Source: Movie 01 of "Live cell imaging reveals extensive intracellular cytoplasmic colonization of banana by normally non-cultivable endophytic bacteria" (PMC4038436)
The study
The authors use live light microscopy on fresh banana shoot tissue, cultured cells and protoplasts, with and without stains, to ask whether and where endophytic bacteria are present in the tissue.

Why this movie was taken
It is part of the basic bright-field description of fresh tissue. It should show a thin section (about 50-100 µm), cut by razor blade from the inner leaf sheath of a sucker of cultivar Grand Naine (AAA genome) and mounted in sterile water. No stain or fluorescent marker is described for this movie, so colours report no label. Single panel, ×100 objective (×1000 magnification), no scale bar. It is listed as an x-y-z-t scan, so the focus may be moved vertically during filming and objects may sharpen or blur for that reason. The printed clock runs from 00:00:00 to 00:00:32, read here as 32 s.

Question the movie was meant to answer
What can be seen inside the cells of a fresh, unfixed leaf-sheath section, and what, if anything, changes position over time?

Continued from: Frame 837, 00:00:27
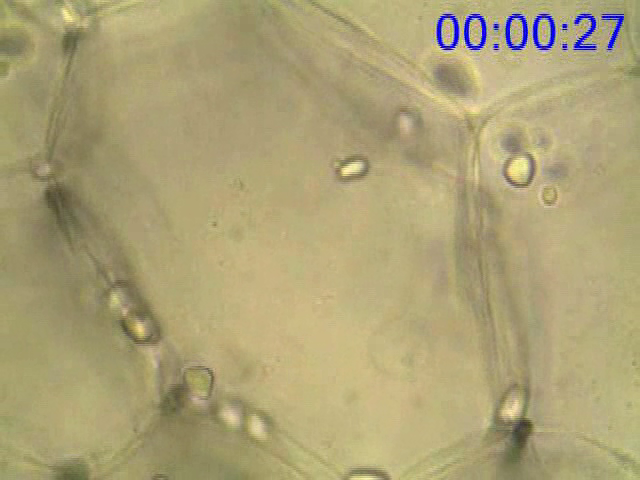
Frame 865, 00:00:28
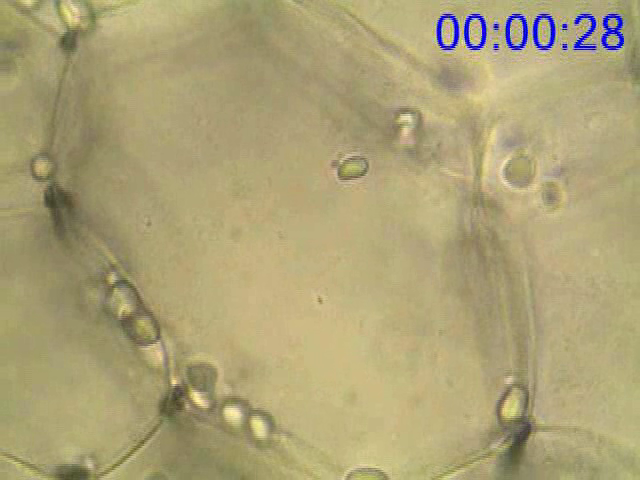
The cells hold their large organelles in place for another second as the focus moves steadily, with no new jump. The right-hand neighbour's compact body fades to an evenly toned disc, while the row beside the lower-left junction and the oval at the lower-right junction gain rims. A body under the upper-right boundary brightens into two parts, probably touching starch-bearing plastids at different depths. The tiny granule still sits against the isolated oval, further supporting a lasting association.

One fine interior speck can be followed through most of the interval: it turns from bright to dark as it comes into focus and wavers about the same place. It is therefore a refractile particle that does not swim or stream; it may be loosely held over the cell's face or jittering in fluid. It could be a small organelle, debris or a non-motile bacterium; its shape cannot decide. The faint wide ring disappears quickly with refocusing, which weakens the nucleus reading.

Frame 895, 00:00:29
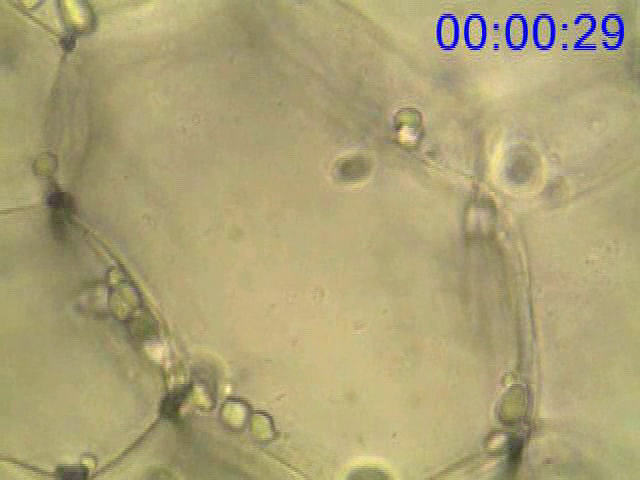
The cells keep their large organelles in place with no new jump, as the focus leaves one layer of peripheral cytoplasm and returns to one seen earlier. Below the right-hand junction, the oval re-forms steadily from a streaked patch at its earlier site, as it did near 13 s, while the isolated oval and the right-hand neighbour's compact body darken into haloed discs. That repeatability suits dense, probably starch-filled plastids held at fixed depths. The compact body's dark spot returns briefly as it defocuses, again favouring refraction over a hilum.

Under the upper-right boundary, one of the two touching bodies gains a rim while its partner brightens, so they are separate bodies at different depths. The boundary itself sharpens from them to the junction, suggesting that they lie close against it.

The interior speck I followed keeps near its spot and slowly changes tilt. A short rod nearby swings from nearly upright to nearly level within a second, while its centre hardly shifts. It can therefore rotate freely and is not stuck flat; Brownian tumbling fits this best, with no streaming or directed swimming.

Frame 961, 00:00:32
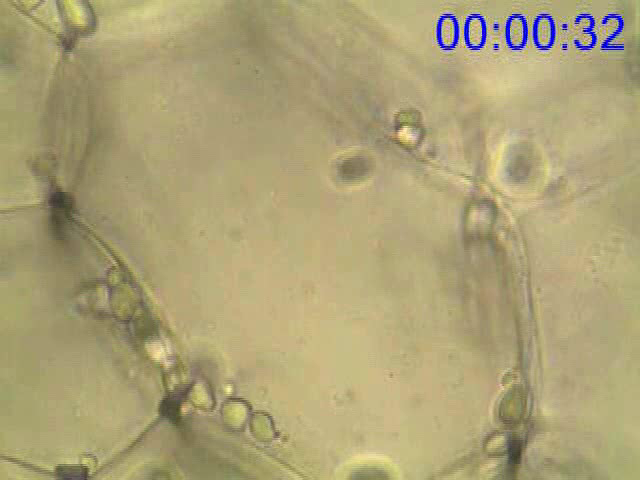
The cells end the movie with nearly all their large organelles anchored, and the focus is now almost still, so this is one of the best tests of motion. In the row beside the lower-left junction, the two outer bodies keep their contact while their rims thin, and the bright granule against the row stays put. The round body above the upper-left junction fades in place, showing that some refocusing continues.

Against this steady background the fine specks in the central cell's interior divide into two kinds. Some dots hardly move. Short rods turn: one can be followed for more than a second as it swings through some 60 degrees and partly back while shifting less than its own length. Focus change does not explain that, so such particles jitter by Brownian motion in the vacuole or mounting water, or twist on a loose attachment.

Granules in the right-hand neighbour and dark ones at the row's outer end emerge and then largely stay put. They could be small organelles or bacteria. Earlier displacements of a few large organelles remain of uncertain cause, and the movie shows no sustained streaming or directed swimming.

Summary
The banana leaf-sheath cells are thin-walled parenchyma with wide, clear interiors, probably large vacuoles that confine cytoplasm to the cell margins. Refractile bodies, probably starch-filled plastids, sit along walls and crowd near cell junctions, while a few lie over cell faces or in strands. Most apparent changes came from focusing through this fixed arrangement: the upper-right neighbour's cluster appeared at 8–10 s and regained bright centres by 13 s, and the isolated oval sharpened at 21–23 s and again by 27 s. Walls and junctions shifted with depth, as the slanting faces of polyhedral cells would. A few organelles truly moved. In the upper-right neighbour one oval glided a third of its length at 11.3–12.3 s, the isolated body and the pair shifted at about 13 s, the pair slid toward the junction at about 14.5 s, and bodies across that cell jumped together at about 14.9 s. A body beside the lower-right junction also slid up to half its width between about 6 and 17 s. At 32 s the row beside the lower-left junction retains its order and spacing. Throughout, fine interior rods turned and jittered near their places.

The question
The movie answers much of it. It shows walls, cell junctions, many starch-like bodies (9, 17 and 23 s), and far smaller granules and rods against them or apparently free. Most large bodies lie in the same places whenever the focus returns to a depth; those named above do not, so they moved. Many fine specks can be followed for a second or more. Their wandering grows roughly in step with time and stays within about a rod's length, as Brownian jitter does, while others return to one place after four seconds and are held. The same group later reported jittering particles, including fine rods and some in vacuoles, in unstained grape cells, and read them as bacteria after staining [PMC7912260]. Without stain, no granule here can be identified as bacterium or organelle, some may lie in the mounting water, and no directed swimming is shown. The organelle shifts have no established cause.

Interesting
1. Organelles in the upper-right neighbour moved from 11 to 15 s without sustained streaming. The slow glide came while focus was almost still and could be actin-myosin pulling. The jump at 14.9 s moved distant bodies at once, more like a fluid or pressure pulse; cutting may also have stressed the cells. Confidence is high that they moved, low on cause. Test: film at fixed focus with and without latrunculin, adding a viability stain such as fluorescein diacetate.

2. Several junctions stay very dark (0, 17 and 32 s), while the corner where three cells meet at 23 s is bright. Some intercellular spaces may hold gas while others are closed or flooded, affecting aeration and where endophytes could live. Confidence is low, because edge refraction also darkens corners and earlier bright-field sections of banana shoot tip showed no obvious intercellular spaces, although electron microscopy did [PMC4455319]. Test: vacuum-infiltrate water and look again.

3. The starch-like bodies vary from tiny and round to large and angular, even among neighbours. Banana fruit starch is similarly varied [PMC9370678]. Plastids may fill or break down starch unevenly, although viewing angle contributes. Confidence in starch is moderate, in uneven turnover low. Test: iodine staining, polarised light and a plastid marker, then sheaths of different ages.

